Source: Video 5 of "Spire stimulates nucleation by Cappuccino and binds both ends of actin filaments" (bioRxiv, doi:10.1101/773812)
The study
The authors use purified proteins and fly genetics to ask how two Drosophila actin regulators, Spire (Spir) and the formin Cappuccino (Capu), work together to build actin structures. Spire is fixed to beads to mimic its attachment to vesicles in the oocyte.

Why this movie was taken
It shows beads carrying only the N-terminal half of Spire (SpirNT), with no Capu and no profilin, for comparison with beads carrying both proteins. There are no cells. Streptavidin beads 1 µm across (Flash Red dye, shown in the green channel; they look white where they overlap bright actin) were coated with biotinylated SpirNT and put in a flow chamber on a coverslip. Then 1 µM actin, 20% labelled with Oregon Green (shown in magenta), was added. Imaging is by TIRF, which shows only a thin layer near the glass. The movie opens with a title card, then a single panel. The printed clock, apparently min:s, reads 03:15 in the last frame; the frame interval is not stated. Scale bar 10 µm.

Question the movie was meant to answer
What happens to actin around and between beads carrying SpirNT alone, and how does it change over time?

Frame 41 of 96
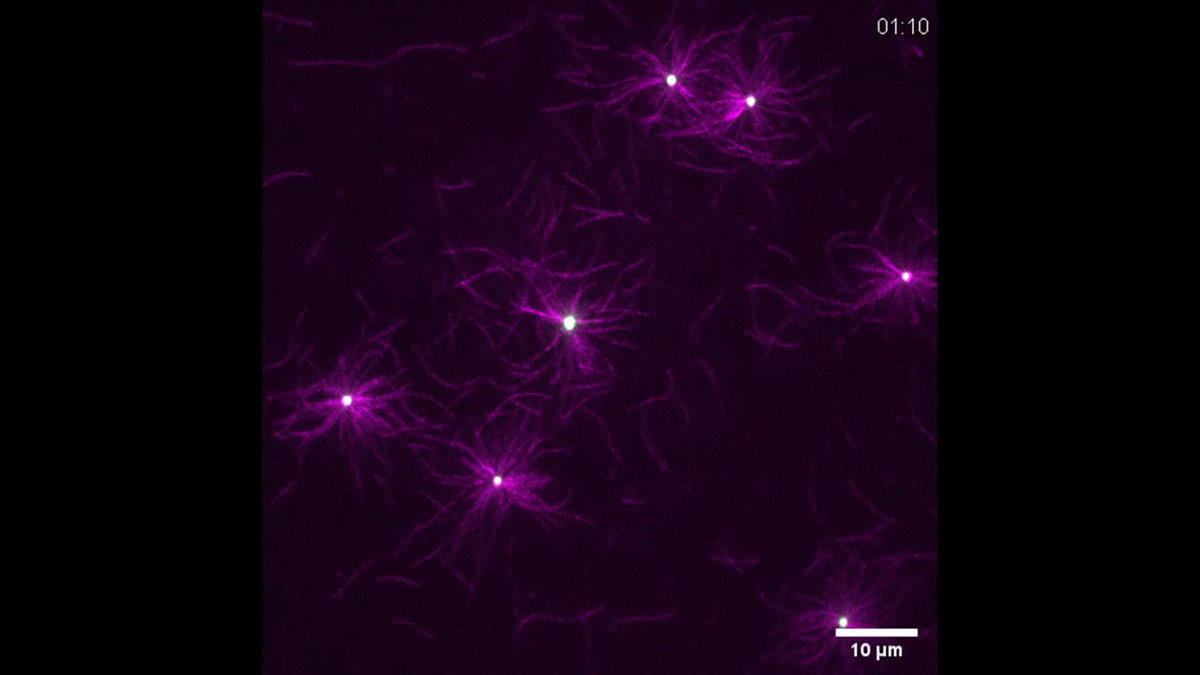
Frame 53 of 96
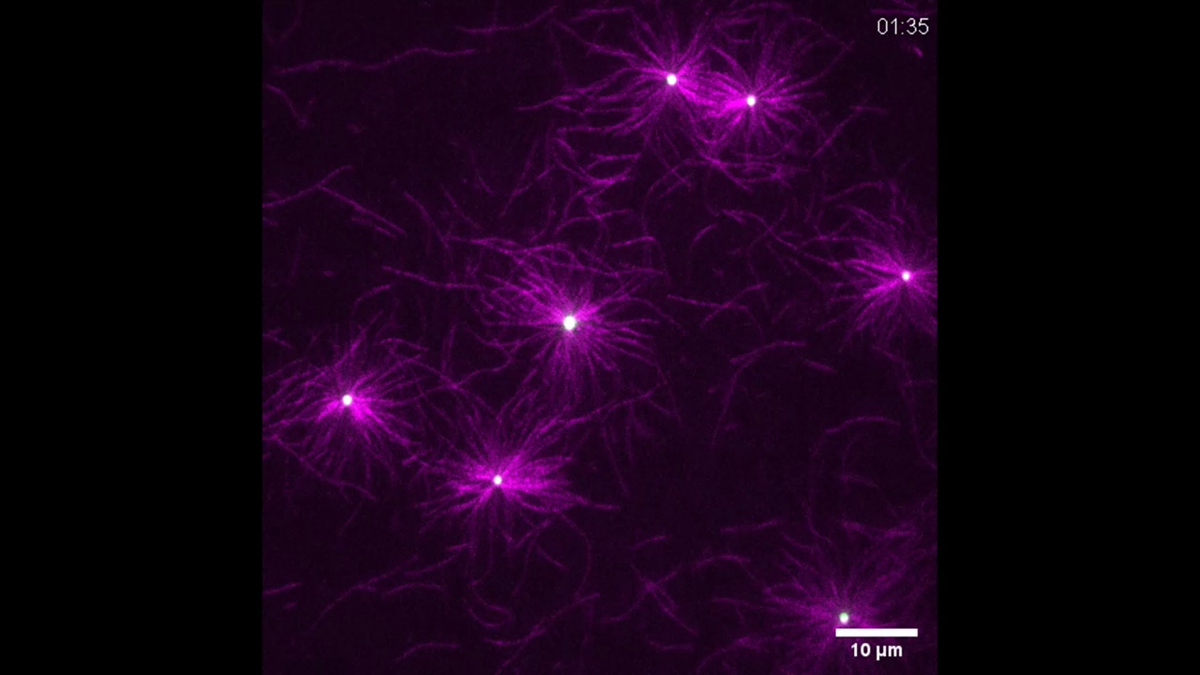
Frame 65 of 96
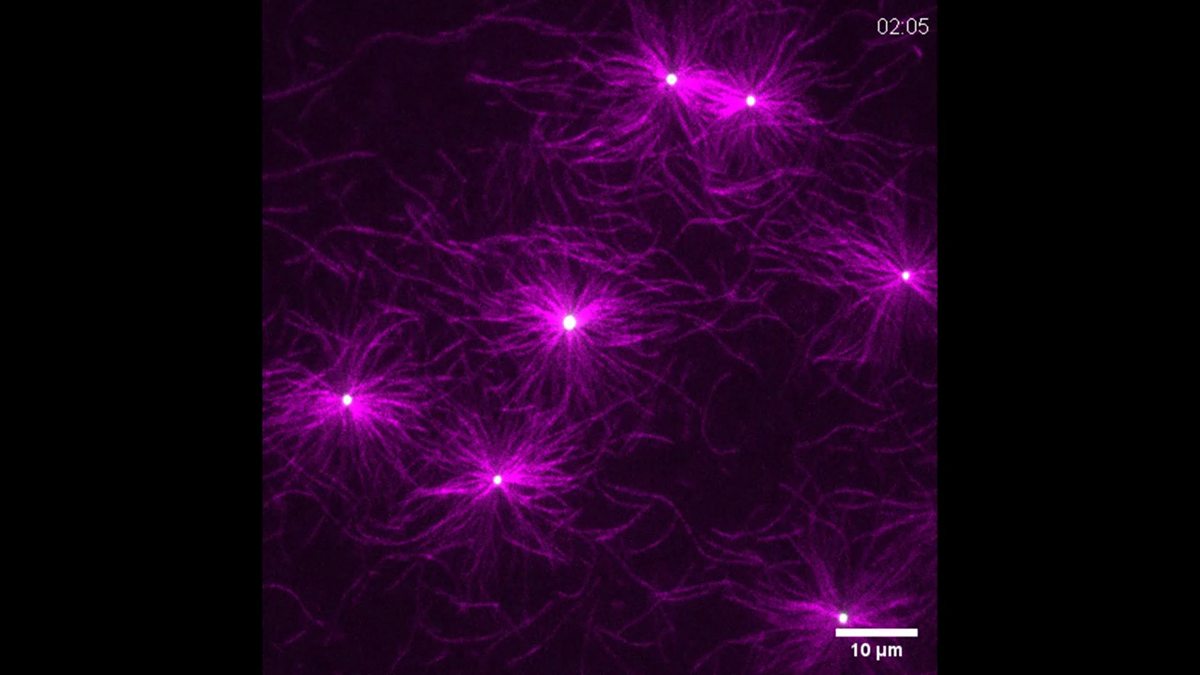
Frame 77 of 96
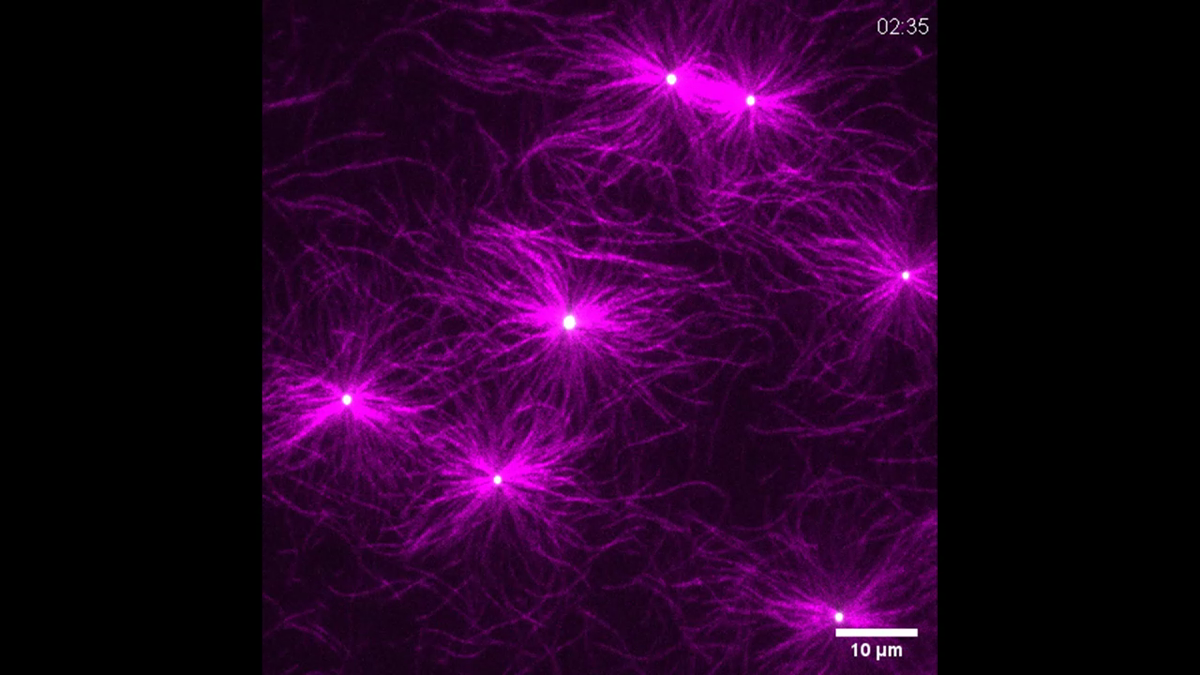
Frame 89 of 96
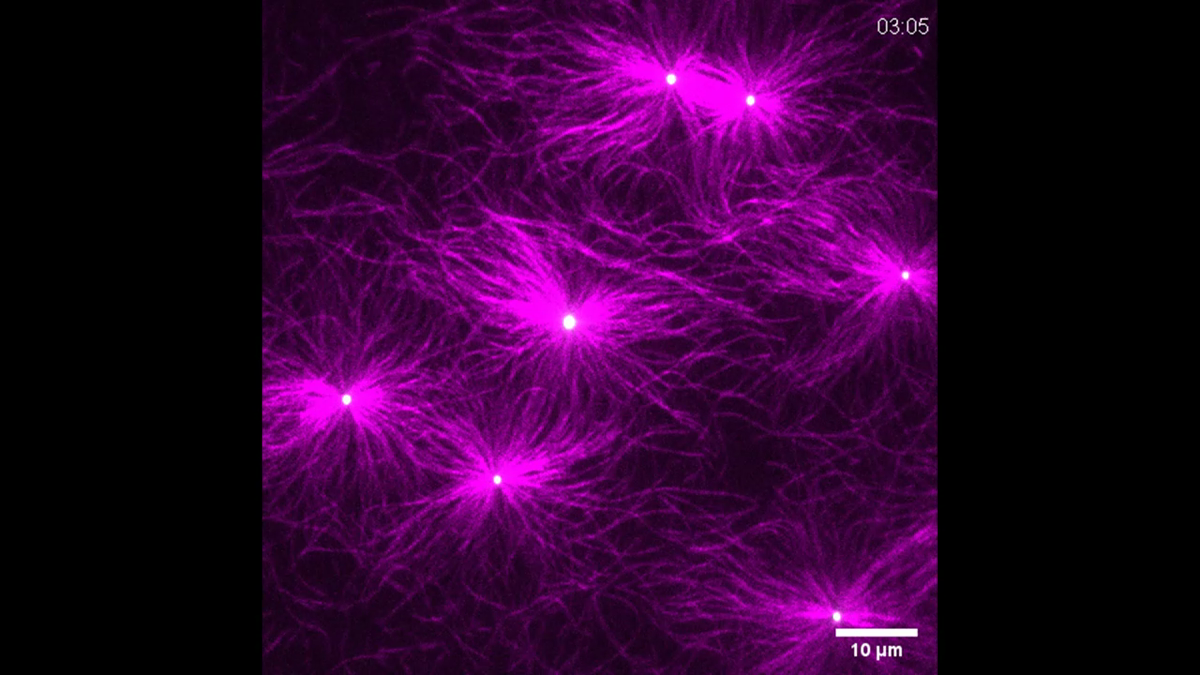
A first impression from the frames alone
Aster arms reach too far too fast for growth from free pointed ends if SpirNT caps the barbed ends. Seen: the zone of bead-directed arms widens from about 6 to nearly 15 µm between 01:10 and 03:15. Established knowledge: at 1 µM actin, barbed ends grow at a micrometre or two per minute and pointed ends add very little. Spire has been reported to cap barbed ends. Inference: if arms grew in place, stable barbed-end capping at the bead with only the distal pointed end growing does not fit. Either the barbed end is distal and free, or subunits insert at a barbed end held but left open at the bead. Even free barbed ends look slow beside the spread, so arms entering the TIRF layer or captured filaments probably contribute.

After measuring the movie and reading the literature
Spire-bead actin arms grow like nearby free filaments
Actin starbursts around Spire-coated beads widen faster than textbook growth, but the one arm that could be followed lengthened no faster than four loose filaments in the same movie, and the paper already shows, on other filaments, that the fast-growing ends point away from the bead.

First, what could not be tested: Video 5 has no polarity mark and no independent clock, and only one arm could be followed. Polarity below comes from the paper's other recordings.

Spire nucleates actin and has been reported to cap the fast-growing barbed end. Stable capping at the bead would leave only slow pointed ends to extend. The first reader saw asters widen too fast for that, and too fast for free barbed ends, and suspected capture.

The widening is seen on 5 of 5 beads measured. On the two cleanest, a fixed-brightness edge moves from 5.5 to about 19 µm between 01:10 and 03:15, 6.0-7.3 µm/min. This is not pure growth: brightening the first image moves the edge outward on 4 of 4 beads, and accounts for all of it on one. A radius less sensitive to filament number gives only 1.8-2.3 µm/min on the clean beads, near textbook, though 4.7-5.2 on two crowded ones.

The one arm followed lengthened at 6.3 µm/min. Of five free filaments with at least three points, four gave 6.9-9.9 µm/min; the fifth, 33.5, was set aside as mistracked. Automatic lengths showed no trend. So the hand-tracked excess over textbook is uncertain, but as measured it is shared by filaments touching no bead and needs no bead-specific cause. Its cause is untested: concentration, timing, pre-formed filaments or tracking error. One free filament was already 23 µm long at 01:10. Figure and movie clocks differ by 10-15 s for the same images, too little to matter.

In other movies, three of three Video 1 asters widen at about 6 µm/min. One bead-held filament each in Videos 7 and 6 lengthens outward at 2.5 and about 2 µm/min, the latter on an inferred scale.

The paper reports fixed marks and typically brighter distal ends in 10 of 10 analysed SpirNT-bead filaments, with profilin; Fig. S1G adds one kymograph without profilin or Capu. On mDia1 beads the marks move, as expected for growth at the bead. One captured barbed end paused from 7.0 to 1.04 subunits/s.

So the reader was right that stable capping at the originating bead does not fit, and right to list a distal free barbed end; that conclusion is already in the source. Insertion at the bead is disfavoured by the paper, not by this movie. Capture and settling were not counted here; the speed argument for them is weak because free filaments are as fast. Figs 1, 5, 6 and 7 were not opened before the call limit.

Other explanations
1. Barbed ends stably capped at the originating bead, pointed ends growing: does not fit the one arm followed or the paper's marks. 0.03.
2. Subunits inserted at a barbed end held open at the bead: not tested by Video 5. Against, from the paper: marks do not move away from SpirNT beads (Fig. 3C, S1G) but do on mDia1 beads (Fig. 2C). 0.04 as main mode.
3. Arms formed in solution and captured: the paper shows capture with a growth pause (7.0, 1.04, 7.54 subunits/s, one filament in Fig. 4A). Not counted in Video 5. Likely minor contributor; 0.1 as main cause of widening.
4. Settling into the TIRF layer: not measured. Methods say some filaments become visible only after some growth.
5. Brightness and density alone: fails on 3 of 4 beads, sufficient on bead C (1 of 4). Clipping may make the control too small, so its share could be larger.
6. Pre-formed or annealed filaments: one 22.9 µm free filament is present at 01:10, too long for textbook growth in 70 s. Share unknown.

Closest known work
Nearest, opened: source preprint 10.1101/773812. Same recording (Fig. 3A) and same polarity conclusion, reached by fiducial marks; it gives no aster spread rate that I found.
PMC3934834, Montaville 2014, opened by passages: Nt-Spire caps barbed ends and is proposed to hold them at vesicles for Fmn2. Same protein family; differs in polarity at the vesicle.
Not opened: PMC3281059 (WCA beads and fibres in TIRF) and PMC2034408 (Capu/Spire mesh), abstract openings only.
Left as new: only a caution that threshold-based aster speed mixes growth with density.

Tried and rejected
Threshold edge as a pure growth rate: rejected, brightening moves it on 4 of 4 beads. Automatic free-filament lengths: medians 1.7-2.5 µm with no trend; new and broken pieces enter the sample, so no confirmation. Decorrelation as a clock test: 0.20 at 5 s to 0.08 at 30 s, no matched control, not used. Track at 33.5 µm/min set aside after seeing its value, a judgement made on plausibility; two-point tracks (3.8, 8.2, 11.6) not used for the range. Video 1: first image lies in the title fade and dropped duplicates make its time step approximate. Splices in Video 5: only repeated frames. The first version of this report omitted the 9.9 µm/min three-point track; now included.

